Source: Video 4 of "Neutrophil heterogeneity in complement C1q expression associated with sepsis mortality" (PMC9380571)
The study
The authors study the complement protein C1q in neutrophils from sepsis patients and in mouse sepsis models, including mice given LPS (bacterial endotoxin), and test what C1q does during severe inflammation.

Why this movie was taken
It is the LPS + C1q condition of a set filmed in the lungs of living mice; companion movies show PBS and LPS alone. Intravital laser scanning microscopy through a pulmonary imaging window, 18 h after LPS. C1q protein (50 µg in 50 µl) was given intravenously at -18 h, -12 h and 0 h of imaging. Red: neutrophils (anti-Ly6G). Green: blood vessel endothelium (anti-CD31). Blue: injected FITC dextran, marking blood flow (displayed in blue). Single panel after a title card. Scale bar 50 µm. The caption says time is marked as minutes; the last frame reads 00:16, and whether this is h:min or min:s is unsure. The mouse strain is not stated for this movie.

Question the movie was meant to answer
In an LPS-treated mouse given C1q, how many neutrophils are in the lung microcirculation, where are they, and how do they behave over time?

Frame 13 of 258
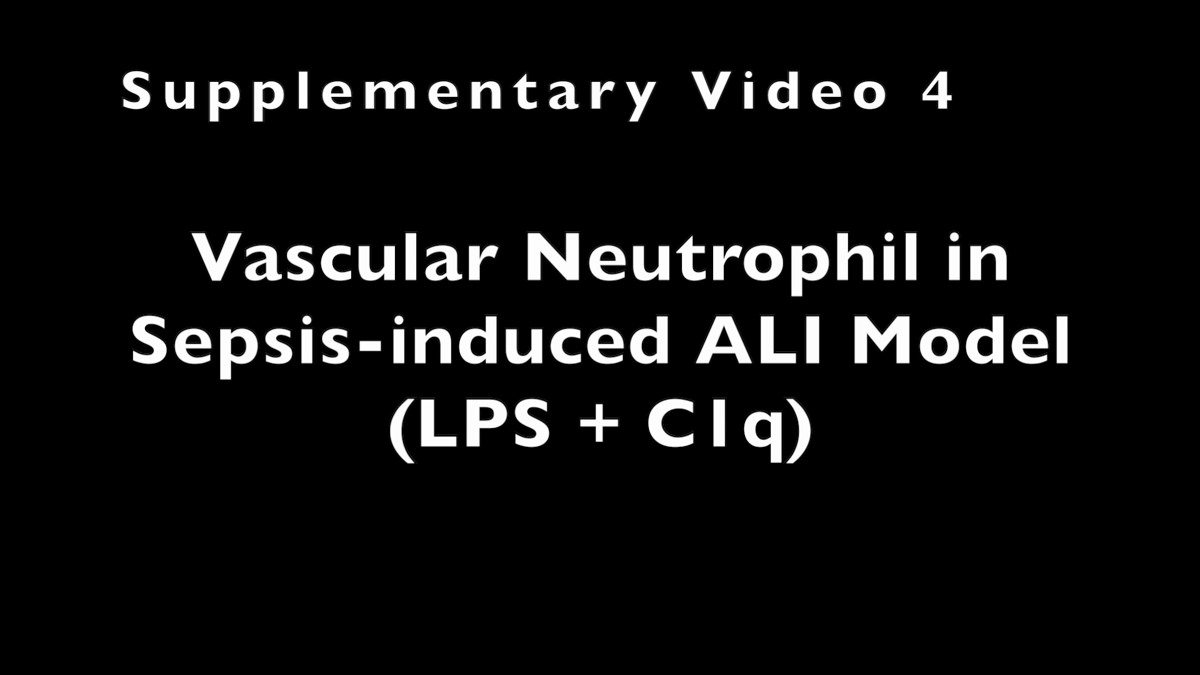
The lung's alveolar capillaries form a dense mesh around the air sacs, with a thin endothelium, marked here by anti-CD31, carrying blood close to the air for gas exchange. Many of these capillaries are narrower than a neutrophil, so even in a healthy lung neutrophils must deform to get through and often pause, giving the lung a standing intravascular pool. In other work, LPS acts through TLR4 on endothelium and leukocytes: neutrophils stiffen as their actin reorganises, integrins and endothelial adhesion molecules are engaged, and the cells lodge, cluster and can block capillary flow. C1q, the recognition subunit of the classical complement pathway, also binds apoptotic cells and can modulate phagocytes. Added C1q might therefore limit neutrophil retention or speed clearance, or it might promote complement-driven inflammation.

The experiment can test this 18 h after LPS by following Ly6G-labelled neutrophils against the vessel wall, with FITC dextran showing which vessels carry plasma. Cells that stay put would point to sequestration, and brief passages to transit.

The lung's state cannot yet be judged, because this frame is only a title card naming sepsis-induced acute lung injury with LPS + C1q. Any C1q effect will also need the companion PBS and LPS movies.

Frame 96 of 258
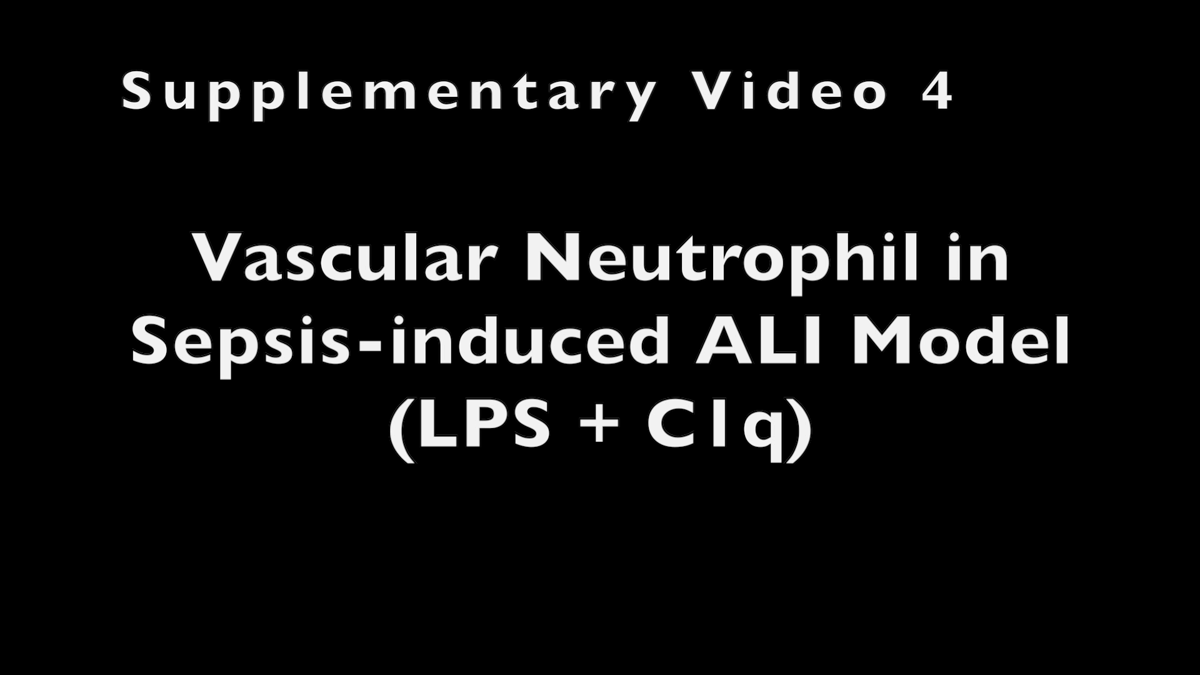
The lung has still not come into view: the title card is only starting to dim, so no neutrophil, endothelial or plasma signal can be read, and nothing about neutrophil retention or capillary flow is yet supported or weakened.

The dosing schedule will matter when the tissue appears. C1q given at -18 h and -12 h was present while the LPS response was developing, and the 0 h dose came as imaging began. A low neutrophil number from the first tissue frame would therefore probably reflect the earlier doses, through less recruitment or faster clearance. A change during the recording could instead include an acute effect of the last dose, but this movie alone could not separate that from ordinary capillary traffic.

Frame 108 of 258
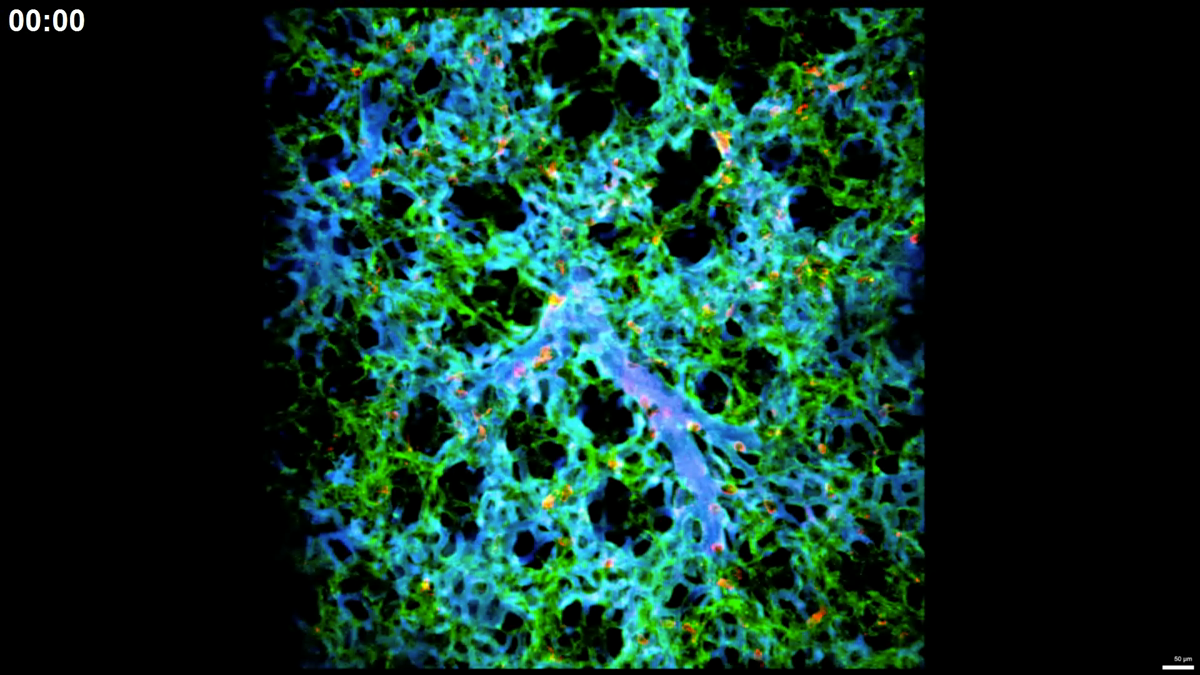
At the start of imaging, this inflamed lung still carries plasma through much of its capillary mesh: dextran fills the network around the dark alveolar airspaces and a larger vessel, roughly 50 µm wide, that branches through it. Patches where CD31 stands out with little dextran may be poorly perfused capillaries, perhaps obstructed by cells, but differences in depth or dye level could look the same.

Neutrophils are scattered throughout as many single Ly6G-positive cells and a few small groups, with no large aggregate filling the field. Some are elongated within the mesh, as expected of cells squeezed into narrow capillaries. Others are rounded and lie over or beside the larger vessel, where there is room to roll or adhere. The diffuse Ly6G haze in its lumen could be fast-moving cells smeared during the scan, or unbound antibody.

One time point cannot separate arrested cells from passing ones, and without the LPS-alone movie this number cannot be called reduced.

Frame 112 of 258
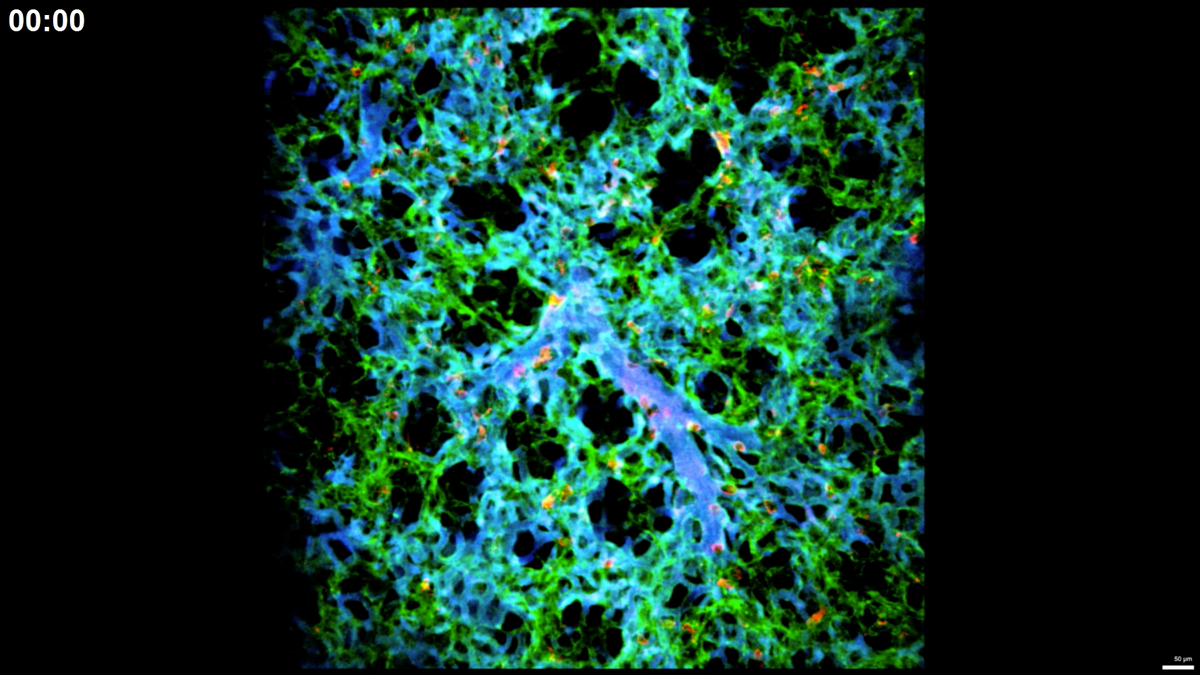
The lung shows no new behaviour here. Every Ly6G-positive neutrophil, in the capillaries and along the larger vessel, keeps its position and shape, and the dextran and CD31 patterns are also unchanged. The clock still reads 00:00, so this is probably the first scan being held rather than a new sample of the tissue. The cells' stillness is therefore not evidence of arrest. In a living lung, plasma flow and freely circulating cells would be expected to alter at least some detail between separate scans, yet even the faint Ly6G haze in the larger lumen stays the same.

The haze thus remains unresolved between fast-moving cells and unbound antibody, and the low-dextran patches cannot yet be called obstructed. Once the clock advances, neutrophils still lodged at the same capillary sites would support retention, while cells replaced by others elsewhere would support transit.

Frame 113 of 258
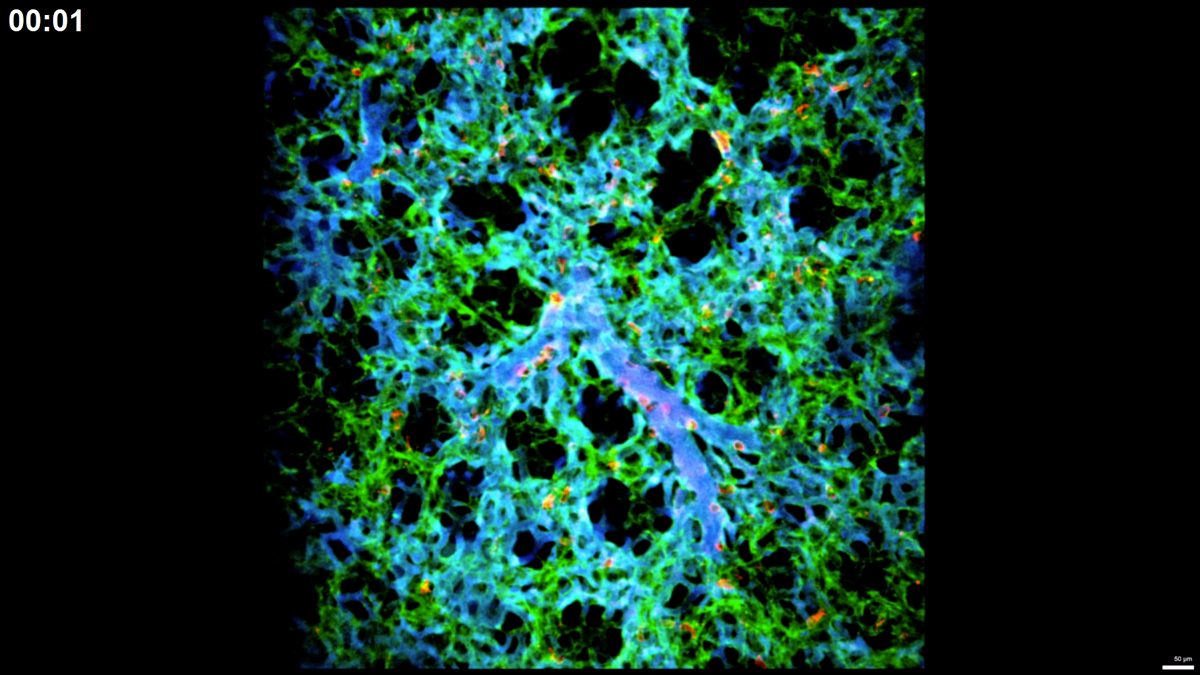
Most neutrophils are being held where they were rather than swept along with the plasma. The clock has reached 00:01 and this is a new scan, yet nearly every Ly6G-positive cell seen before, singly in the mesh or in small groups along the larger vessel, is at the same site. Free blood flow would have carried them away, even if the step is one second, so they are probably wedged in narrow capillaries or adherent to endothelium. One interval cannot show how long they stay.

A few cells look altered: one beside an alveolus, near the left branch of the larger vessel, is brighter and more elongated, perhaps reshaping in its capillary, though a small depth shift could contribute.

The diffuse Ly6G haze in the larger lumen has thinned a little. A haze of similar strength fills the large vessel of the companion PBS lung, where few neutrophils are visible, so unbound antibody or signal spill-over is a likelier source than a stream of fast-moving cells. The low-dextran patches persist, which is compatible with poor perfusion but does not prove obstruction.

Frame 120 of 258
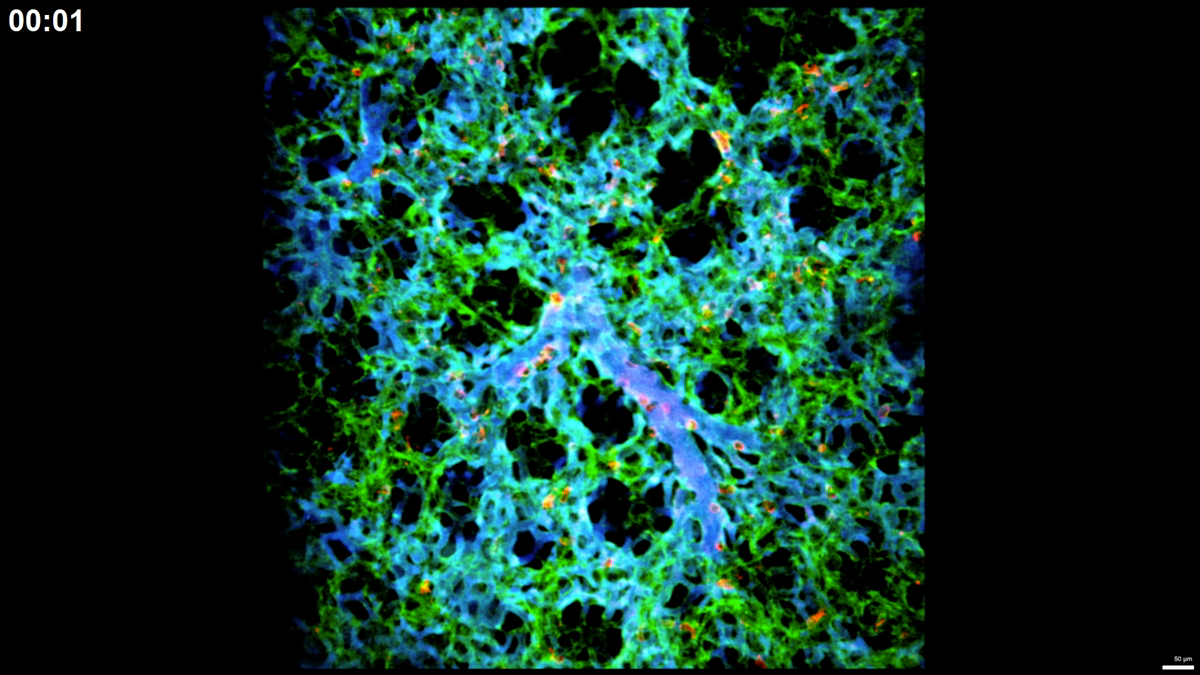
The lung shows no new behaviour: the clock still reads 00:01, and every neutrophil, plasma-filled capillary and low-dextran patch is as it was, so this is almost certainly the same scan being held. The stillness adds nothing to the case for neutrophil retention, which still rests on the single step from 00:00 to 00:01. Even the Ly6G haze in the larger vessel's lumen is unchanged, although blood there should reshuffle its cells within a second or less, which supports a repeated image rather than halted flow.

It follows that each clock step, not each movie frame, is one sample of the tissue. Neutrophils that lodge and leave between two scans would be missed, so the movie is best suited to showing cells that stay for several steps. The groups along the left branch of the larger vessel and beside the alveoli below it are good cells to follow at 00:02.

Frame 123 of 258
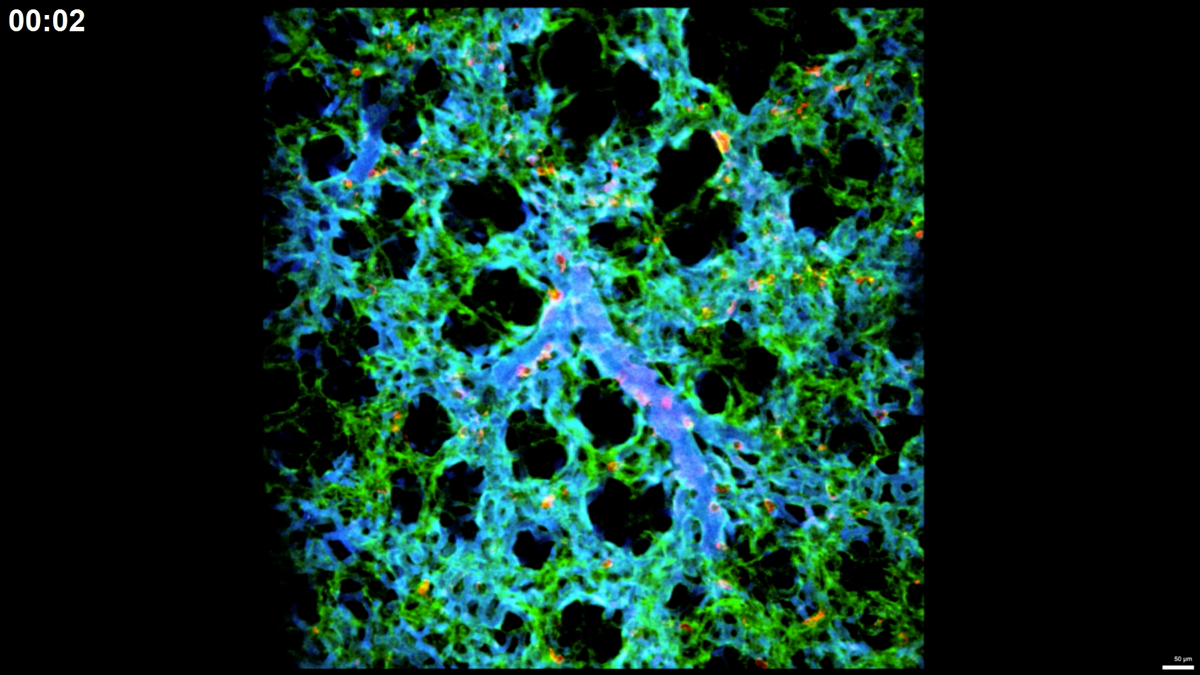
Most neutrophils are still being retained at 00:02, a new scan, but two in the larger vessel have begun to edge along it. The Ly6G-positive cells at the fork, at the lower end of the right branch and beside the alveoli below hold their sites. In the right branch, a cell about midway has moved toward the fork by roughly one cell diameter since 00:00, and the cell at the side-branch mouth by about half a diameter, while the vessel walls stay fixed and dextran fills the lumen. Such short steps through a second clock interval favour adhesion with slow crawling there, probably through integrins, and tight fit in the capillaries, over a chance pause in the flow.

The alveolar airspaces now look wider and clearer, and fine CD31-positive capillaries that crossed some of them have faded. Their centres barely move, so breathing or a depth shift probably brought a different level of the alveoli into view; slight inflation is also possible, but tissue remodelling is unlikely this fast.

That limits the apparent losses. An elongated cell right of the fork has nearly vanished and the left-branch group looks smaller, but these cells may have left or simply gone out of focus. The Ly6G haze persists in the right branch, as unbound antibody would.

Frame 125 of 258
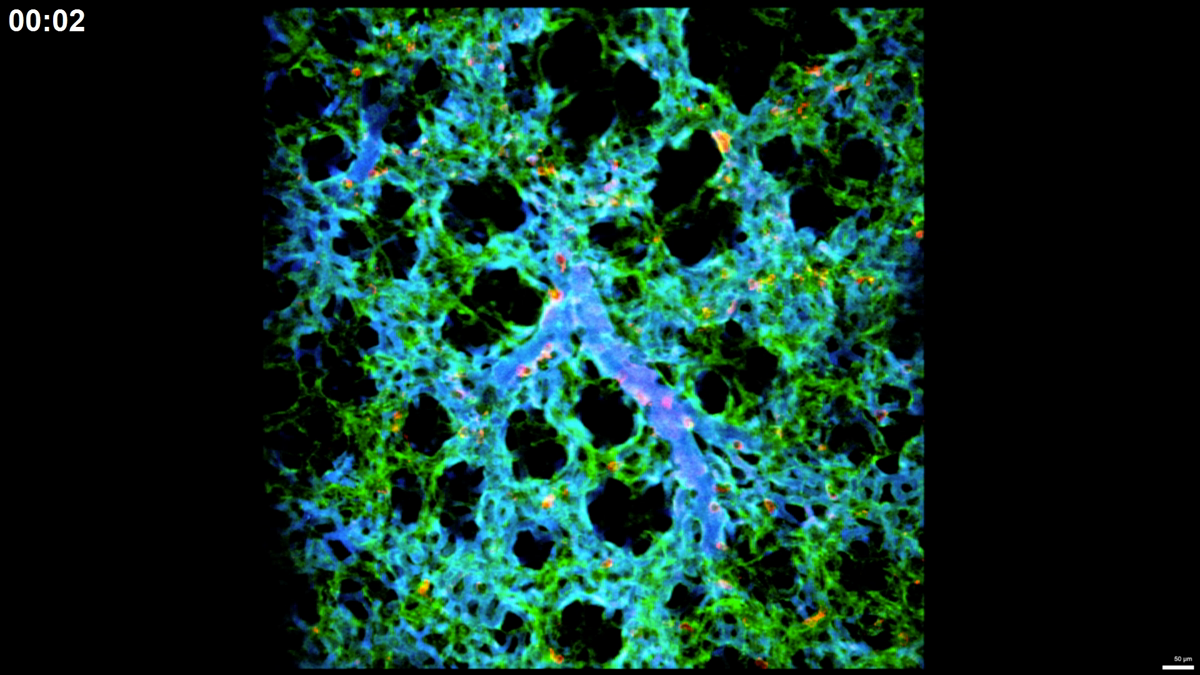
The lung shows no new behaviour: the clock still reads 00:02, and the neutrophils, plasma-filled vessels and alveolar outlines all match the previous frame, so this is the same scan held. It adds no time to the retention seen across the two clock steps, and the elongated cell right of the fork and the smaller left-branch group remain unexplained.

The held scan does show where the retained cells sit. Several neutrophils line the right branch of the larger vessel, one of them where a side branch joins. A few near its lower end show Ly6G as a rim around a darker centre, as expected for a surface protein on intact, rounded cells. Dextran surrounds them and fills the lumen, so these cells do not plug the vessel. Adhesion to its wall is therefore more likely than wedging there, though the 00:03 scan must show whether they stay.

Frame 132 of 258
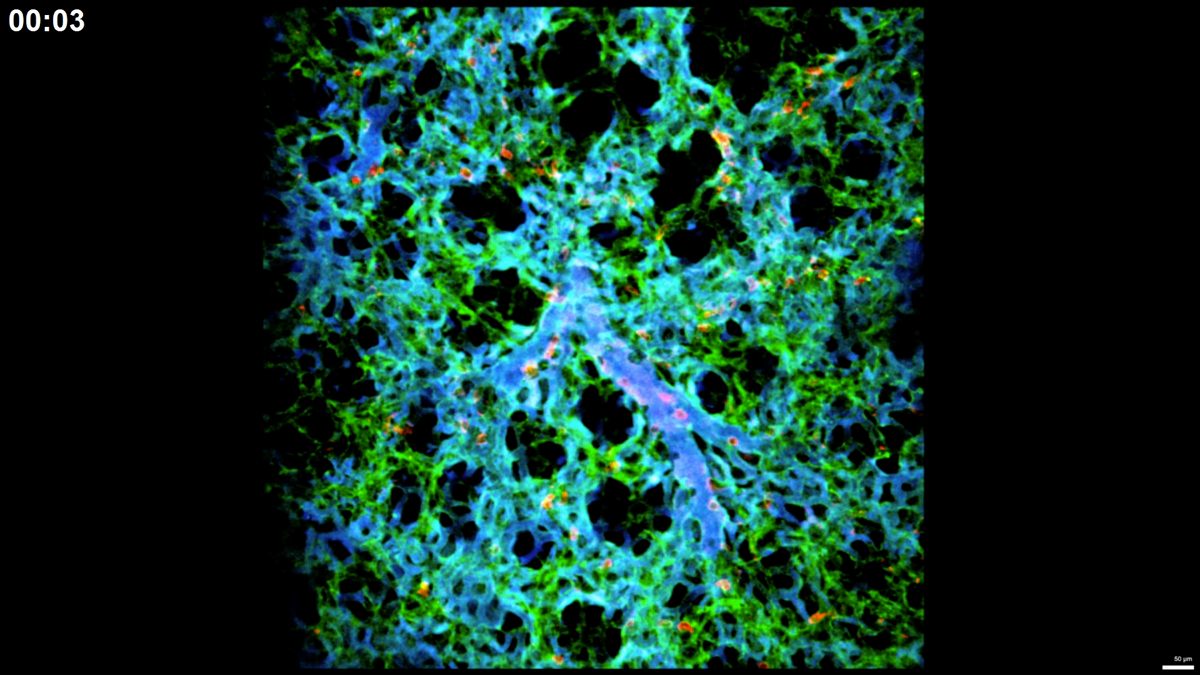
Retention continues through a third clock step, with a slow advance in the larger vessel. At 00:03, Ly6G-positive neutrophils remain along both branches and at the fork. The cell at the side-branch mouth has moved nearly one cell diameter into the right branch, toward the fork, and shows a clear surface rim; the cell ahead of it has edged the same way. Farther out in the side branch, a rimmed cell has also advanced toward the mouth, by about half a diameter. Dextran still surrounds them, so they are not plugging the vessel. One scan per step cannot show the path, but the moves are shorter than the gaps between these cells, so crawling along the wall is likelier than replacement.

The airspaces have narrowed again and the fine CD31-positive capillaries across them have returned. This reversal favours breathing or a depth shift over lasting structural change. The left-branch group is also clearer, so its apparent shrinkage at 00:02 was probably not true loss. By the same logic, the brighter neutrophils beside the alveolus above and left of the fork may have arrived or simply come into focus, and need following.

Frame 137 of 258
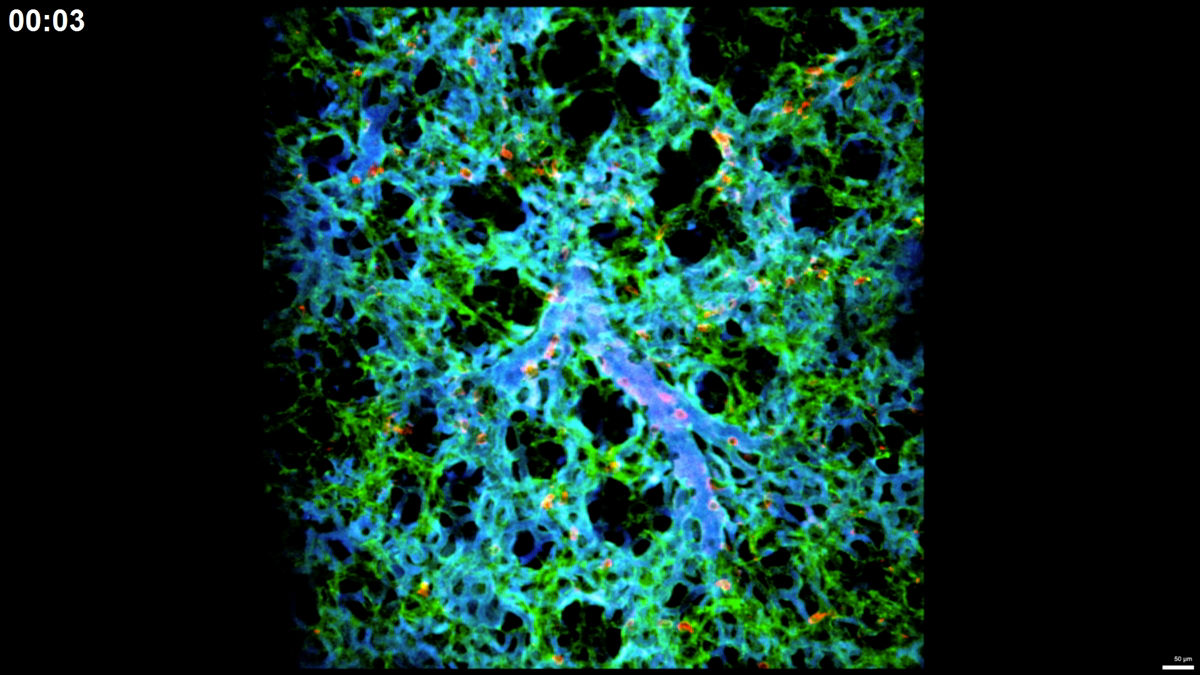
The lung shows no new behaviour: the clock still reads 00:03, and every Ly6G-positive neutrophil, the dextran-filled lumen and the alveolar outlines match the previous frame, so this is the same scan held. Retention therefore still rests on three clock steps, and the slow advance of the right-branch cells toward the fork is neither supported nor weakened.

The vessel's identity matters for explaining the rimmed cells there. In other work, neutrophils mostly adhere to venules in the systemic circulation, whereas in the lung they are held chiefly in capillaries. Cells at the wall of a vessel this wide would need adhesion, because fit alone could not hold them. Whether it is an arteriole or a venule cannot be read without flow direction, which a single scan per step does not reveal. At 00:04, the rimmed cells in the right branch and the neutrophils brightening beside the alveolus above and left of the fork are the ones to check.

